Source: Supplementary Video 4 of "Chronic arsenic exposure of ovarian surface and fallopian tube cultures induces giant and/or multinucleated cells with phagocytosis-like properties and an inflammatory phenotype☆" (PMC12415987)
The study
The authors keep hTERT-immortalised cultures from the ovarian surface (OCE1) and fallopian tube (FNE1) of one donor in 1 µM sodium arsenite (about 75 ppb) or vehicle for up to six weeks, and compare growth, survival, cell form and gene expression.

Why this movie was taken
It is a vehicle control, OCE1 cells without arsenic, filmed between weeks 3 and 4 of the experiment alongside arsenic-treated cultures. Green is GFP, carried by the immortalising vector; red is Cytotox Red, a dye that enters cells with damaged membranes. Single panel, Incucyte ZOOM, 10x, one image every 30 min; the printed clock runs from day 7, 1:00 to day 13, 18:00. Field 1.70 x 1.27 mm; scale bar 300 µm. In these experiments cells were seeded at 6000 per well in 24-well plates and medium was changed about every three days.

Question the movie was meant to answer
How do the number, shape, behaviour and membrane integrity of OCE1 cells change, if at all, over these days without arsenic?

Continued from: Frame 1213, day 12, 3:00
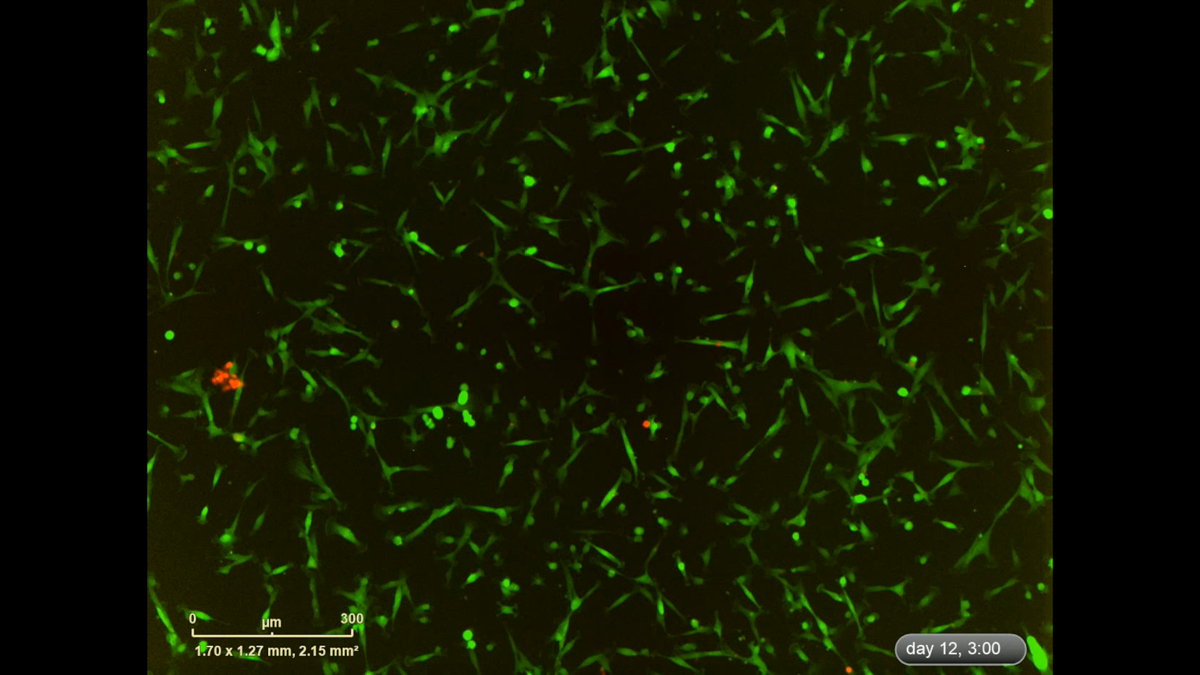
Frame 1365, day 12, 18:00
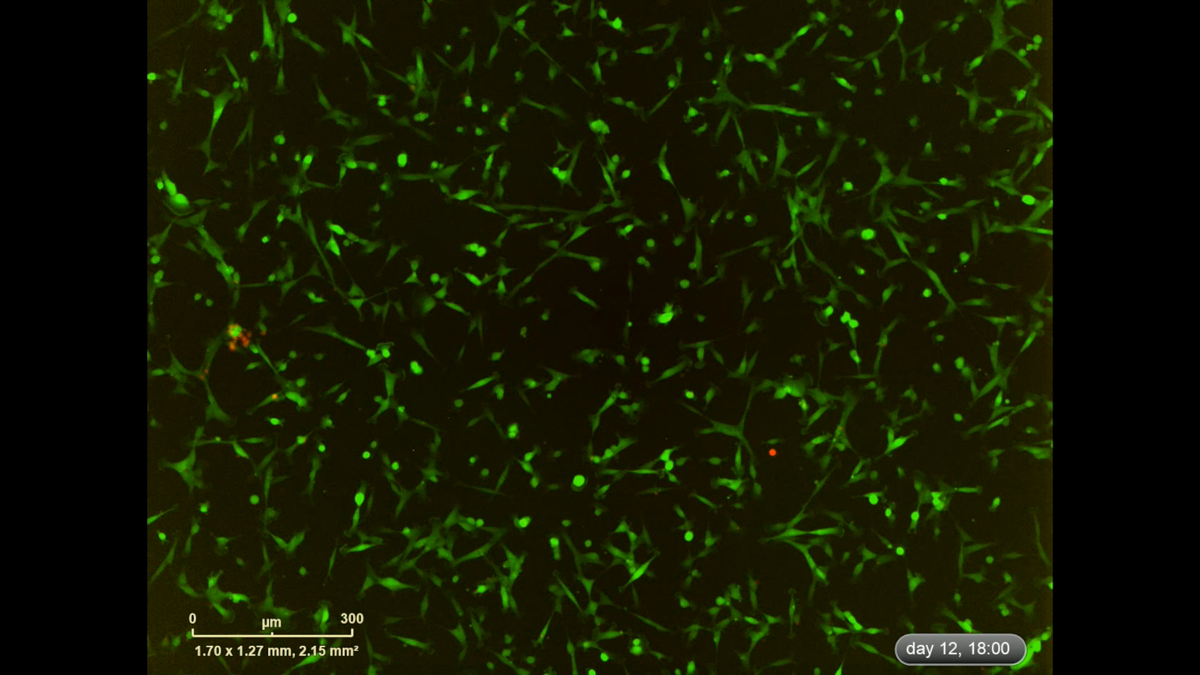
The OCE1 population approaches its peak while its living cells take apart the large clump of dead ones. By 5:00 the cluster of rounded cells seen at 3:00 has mostly dispersed without taking up dye, which favours mitosis followed by respreading over lasting poor attachment. GFP-positive cells now number roughly 640, up from about 560 at 3:00, but the doubling time has lengthened to between three and four days. Growth is slowing although most of the surface is still bare, so nutrient supply or contact signalling could contribute as well as space. Cells remain separate spindles and branched strings.

The clump keeps its outline until about 8:00, but its dye signal has been falling steadily since it settled and is already down to about a third. It then stretches, sheds fragments by 10:30–13:00 and loses more than half of what remains by 15:30. GFP-positive cells repeatedly overlap it, and a fragment lies beside a spread cell. Traction probably pulls it apart, while DNA degradation or dye loss would explain the slow fading that came first. The central body keeps its brightness, arguing against uniform bleaching. It travels over 200 µm, mostly before 13:00, presumably carried by motile cells.

Neighbours still exclude Cytotox Red, so disturbing the clump causes no visible wave of membrane failure.

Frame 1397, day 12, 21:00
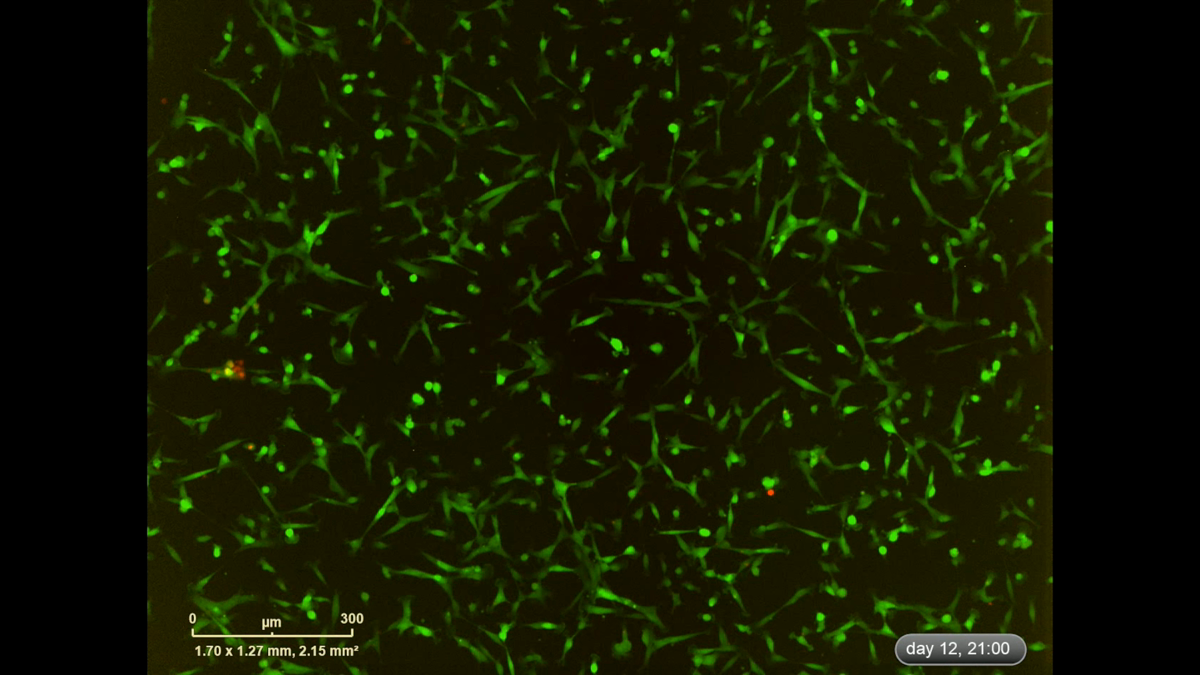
Living OCE1 cells now haul the dead remnant around rather than clear it. The dye-positive clump is dragged about 50 µm one way by 19:30, then some 35 µm along a different path by 20:30, tightening as it goes, and stays at the end of a stretched GFP-positive process; by 21:00 a thin process reaches it from the opposite side as well. Such tethers suggest opposing pulls from different cells. Since the clump's dye hardly falls over these three hours, the steep loss earlier in the day looks more like a bout of shedding than digestion. Small fragments do separate: two lie apart by 19:00 along living cells, and one probable fragment sits about 140 µm away by 21:00. The central body again moves in bursts, about 60 µm overall, ending against a bright rounded cell.

Division probably continues: near the clump, two adjacent rounded cells at 19:30 are four by 20:30, then two doublets, consistent with near-synchronous mitoses, although a rounded neighbour could have joined. Elsewhere, spindles link into a branched ring without forming a sheet. Net growth is within counting error, and new membrane failure remains rare.

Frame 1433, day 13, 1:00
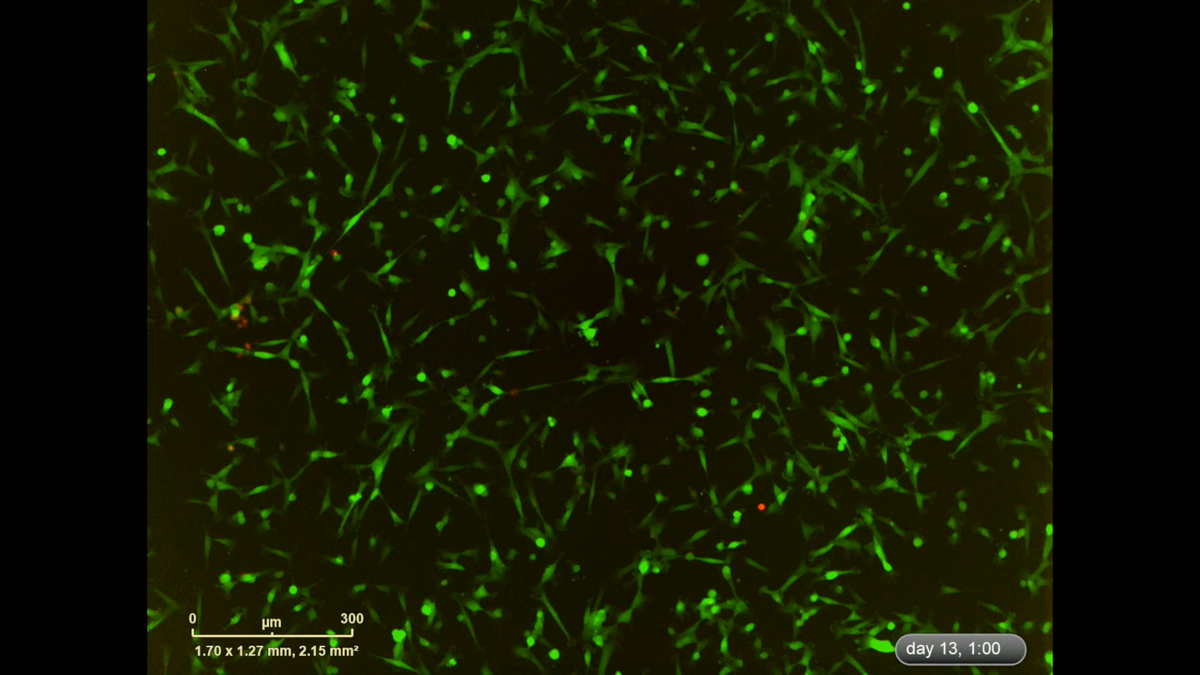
Motile OCE1 cells break the dead clump into separate loads, supporting episodic shedding by traction. Its main part moves roughly 110 µm in all, fastest between 22:30 and 23:00. By 23:00 a small dye-positive group has separated clearly; it lies about 120 µm away at 0:00, then about 70 µm away at 1:00, beside a long GFP-positive spindle. Such reversals suit remains pulled by living cells that change direction. Another small dye-positive spot now lies on a living cell about 200 µm from the clump, and could be a carried fragment or a new small death.

The central body moves only about 35 µm. Its nearest living neighbours switch between spread and rounded forms, yet it stays compact and bright, and at 1:00 it lies clear of any bright cell body. This favours loose surface attachment over engulfment.

Rounded singles and doublets still come and go, consistent with mitosis. Net growth is within counting error, cells remain spindles without a sheet, and no wave of membrane failure appears.

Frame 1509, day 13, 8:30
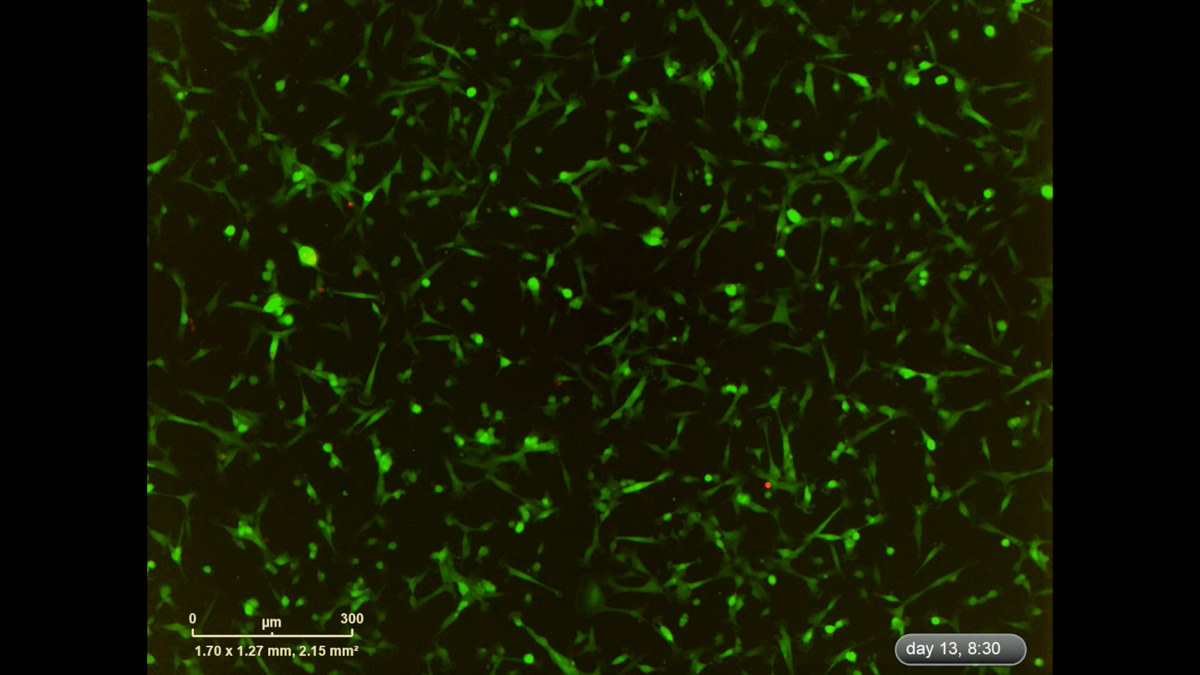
A few living OCE1 cells now gather on the dead clump and all but cover it. Bright GFP-positive cells crowd against it by 2:00–2:30 and form a thick mass by 4:30, with the dye-positive material trailing from one end; one fragment is left behind by 5:30. By 8:30 the mass is a compact body about 40 µm across, wider than most rounded cells, some 160 µm from the clump's earlier site.

Most dye disappears as separate debris, but the mass is not simply rid of it: its Cytotox Red signal stays well above that of another cell mass with equally bright GFP nearby, so the overlap is not spill-over from GFP. This revives local clearance by engulfment, which the day 12, 21:00 note discounted. Living cells wrapped over the debris would look similar, while a leaking GFP-positive cell is less likely because the GFP remains bright.

The central body jumps about 70 µm between 3:30 and 4:00 beside a small GFP-positive cell, then drifts back and ends only some 30 µm from its start, still bright; a carrier that turned round would do this. Elsewhere the cells remain separate spindles with scattered rounded doublets. Numbers have not risen since day 12, 18:00, so division may now be balanced by loss or slowing. No wave of membrane failure appears.

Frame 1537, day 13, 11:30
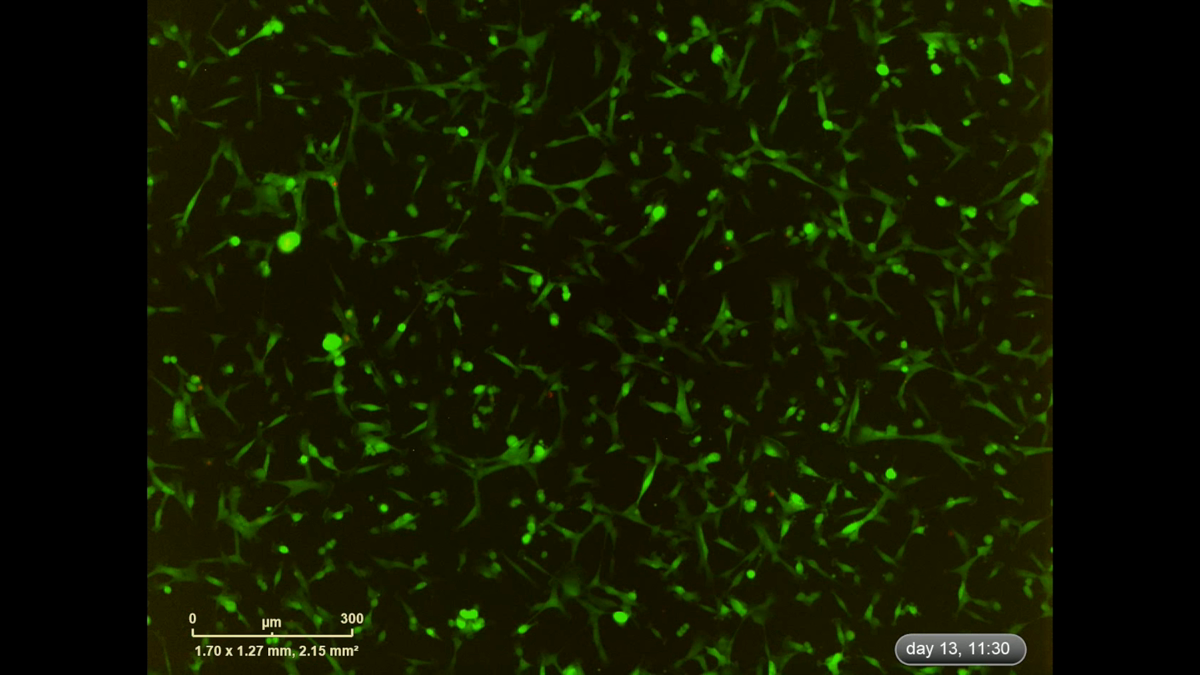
Living OCE1 cells continue to handle the dead material, and almost no strong Cytotox Red signal remains. The compact mass rounds up by 10:00, stays about 40 µm across and moves some 55 µm, most of it between 10:00 and 10:30. Its GFP stays bright while the dye overlap becomes more central and does not weaken, which favours enclosure or engulfment over a leaking cell, although material lying above or below would look similar. Another large GFP-positive body, which lacks such an internal dye signal, reaches a small dye-positive fragment by 9:00. The two then travel together, the body covering about 130 µm overall, mostly after 10:30, as it changes from spread to rounded.

The central body, bright for days, dims sharply between 9:30 and 10:00 after bright cells come alongside, leaving a faint smear by 11:30. That is probably too abrupt for digestion, so break-up, detachment or covering is likelier.

Spindles link into longer branched strings without forming a sheet, and rounded clusters still suggest division. Net growth is within counting error, and no wave of membrane failure appears.

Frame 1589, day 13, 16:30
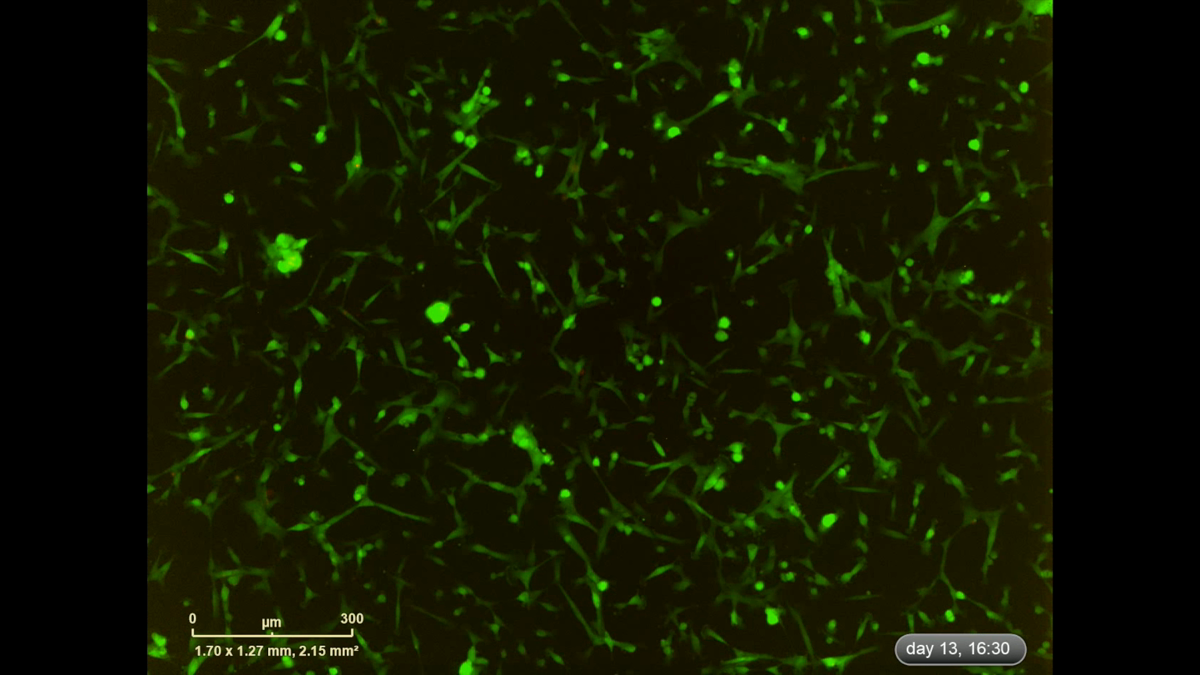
Some living OCE1 cells now gather around the compact mass linked to the dead clump and form a poorly spread aggregate. Spread neighbours touch it by 12:00–13:00 and stay mostly stretched until 15:00; between 15:00 and 15:30 some round up against it and the brightly fluorescent area grows by more than half. By 16:30 it is a lobed cluster about 75 µm across, with a dim, flattened margin and pointed processes, so several cells adhere while others remain partly attached to the surface.

The weak dye overlap stays in one rounded lobe, the original compact body, and the lobes that joined lack it. That fits debris enclosed by, or stuck to, that one body, with recruitment of clean neighbours afterwards; whether the body itself is one cell or several cannot be resolved.

The second large body travels about 200 µm overall, fastest between 15:00 and 15:30. Its dye-positive fragment trails along a thin process until 15:00 and is gone by 15:30, perhaps lost as the attachment released. Another spot stays with one spindle cell as it moves back and forth, consistent with stable attachment or engulfment.

The branched string near the lobed cluster dissolves while others link elsewhere, so contacts remain temporary. Net growth is within counting error, and no wave of membrane failure appears.

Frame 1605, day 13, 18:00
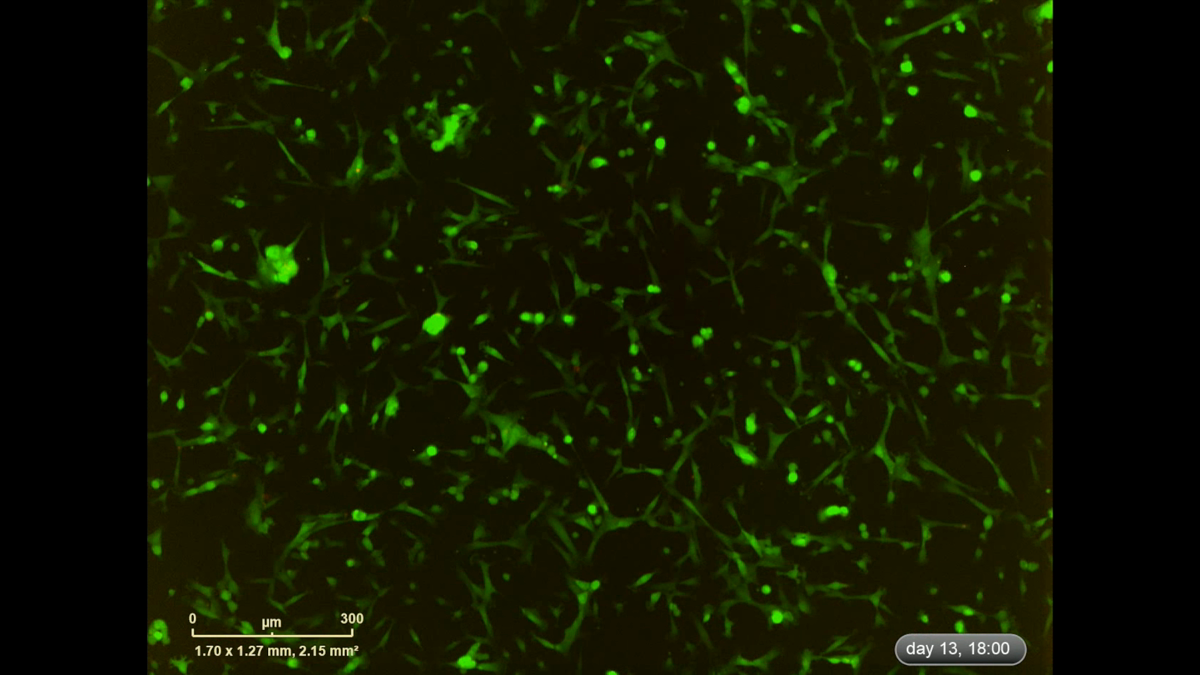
Living OCE1 cells keep gathering into temporary aggregates. The lobed cluster stays about 75 µm across, moves no more than some 20 µm and keeps its dim, flattened margin and pointed processes, so some members remain attached to the surface. Its dye overlap is still confined to one rounded lobe, leaving enclosed debris possible. Some 250 µm away, elongated overlapping cells and rounded neighbours that had already come together by 16:30 draw up between 17:30 and 18:00 into a bright, ragged group about 100 µm wide. Its members exclude dye, so contraction and loosened adhesion are likelier than death, although coincident mitoses could contribute. The second large body stays compact.

One spindle cell retains its dye-positive spot, still consistent with attachment or engulfment. Rounded doublets still appear, but numbers have stayed near 600–640 for a day, so births now roughly match losses or division has slowed.

Overall, this untreated culture grew from about 80 to roughly 600 cells or more, seven- to eightfold, with most of the rise before day 12, 18:00. Most remain motile spindles with open ground between them and no sheet, and membrane failure stayed sporadic apart from the clump that arrived on day 10.

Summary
OCE1 cells attach, spread by actin-driven protrusion, crawl and divide, and Cytotox Red marks only those whose membranes fail. About 80 cells, mostly unspread spheres, are present at day 7, 1:00, and most have flattened and become motile by 21:30. After this lag, GFP-positive cells number roughly 160 by day 8, 18:00, 360 by day 10, 11:00 and 640 by day 12, 18:00, then stay near 600–640. Transient rounded doublets suggest division as the main source.

Spindles and branched strings form and dissolve throughout, so motility probably outweighs adhesion and no sheet appears. A dye-positive clump, probably settled dead cells, arrives between day 10, 17:30 and 18:30, across the one missing image. Living cells shift it, its dye fades steadily, it sheds fragments on days 12–13, and bright cells crowd over the rest around day 13, 2:00–8:30. From day 13, 13:00 some living cells gather into compact aggregates with almost no dye, while most remain separate.

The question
Without arsenic, OCE1 number rises seven- to eightfold before levelling off, shape changes from spheres to motile spindles, and membrane integrity is largely preserved (day 7, 1:00; day 10, 11:00; day 13, 18:00). Dye-positive bodies fall from about nine to a few. The day 10 clump (still evident at day 12, 3:00) is the exception. It came with other stained bodies while the plate had probably been handled, so it is more likely imported than a local die-off. Late aggregation is the other change in behaviour.

The movie answers shape and growth clearly, although late counts carry perhaps 10% error from overlap. It answers death only partly: detached dead cells may leave or arrive, and dye fades. One field also cannot show variation between wells, or any arsenic effect without the treated movies.

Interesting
Living cells move and disperse dead material, and bright cells cover the clump on day 13. The resulting mass keeps a dye signal in one rounded body for about 15 hours, well above equally bright neighbours. This could be traction on sticky debris or engulfment, which epithelial cells are known to be capable of (PMC5712531). I am fairly sure of the movement and the retained dye, unsure of engulfment. Confocal imaging with a membrane dye and a pH-sensitive label on dead cells, with or without phosphatidylserine blockade, would separate them.

Some cells form lobed or ragged aggregates on day 13, one around the body that absorbed the clump. Debris may nucleate adhesion, or contraction and weakening substrate attachment may do so. I am confident that they form, not why. Adding labelled debris, staining cadherins and inhibiting myosin would test this.

Apparent doubling time lengthens from about one day (day 8) to over two days (days 10–11) and three to four (day 12), then net growth stops, although GFP-bright cell bodies cover only about a quarter of the field. The area covered by GFP levels off too, so undercounting is not the main cause. Nutrient depletion, early contact signalling or loss of poorly attached cells could explain it. I am confident of the slowing, not its cause. A nuclear label, EdU and controlled medium changes would decide.

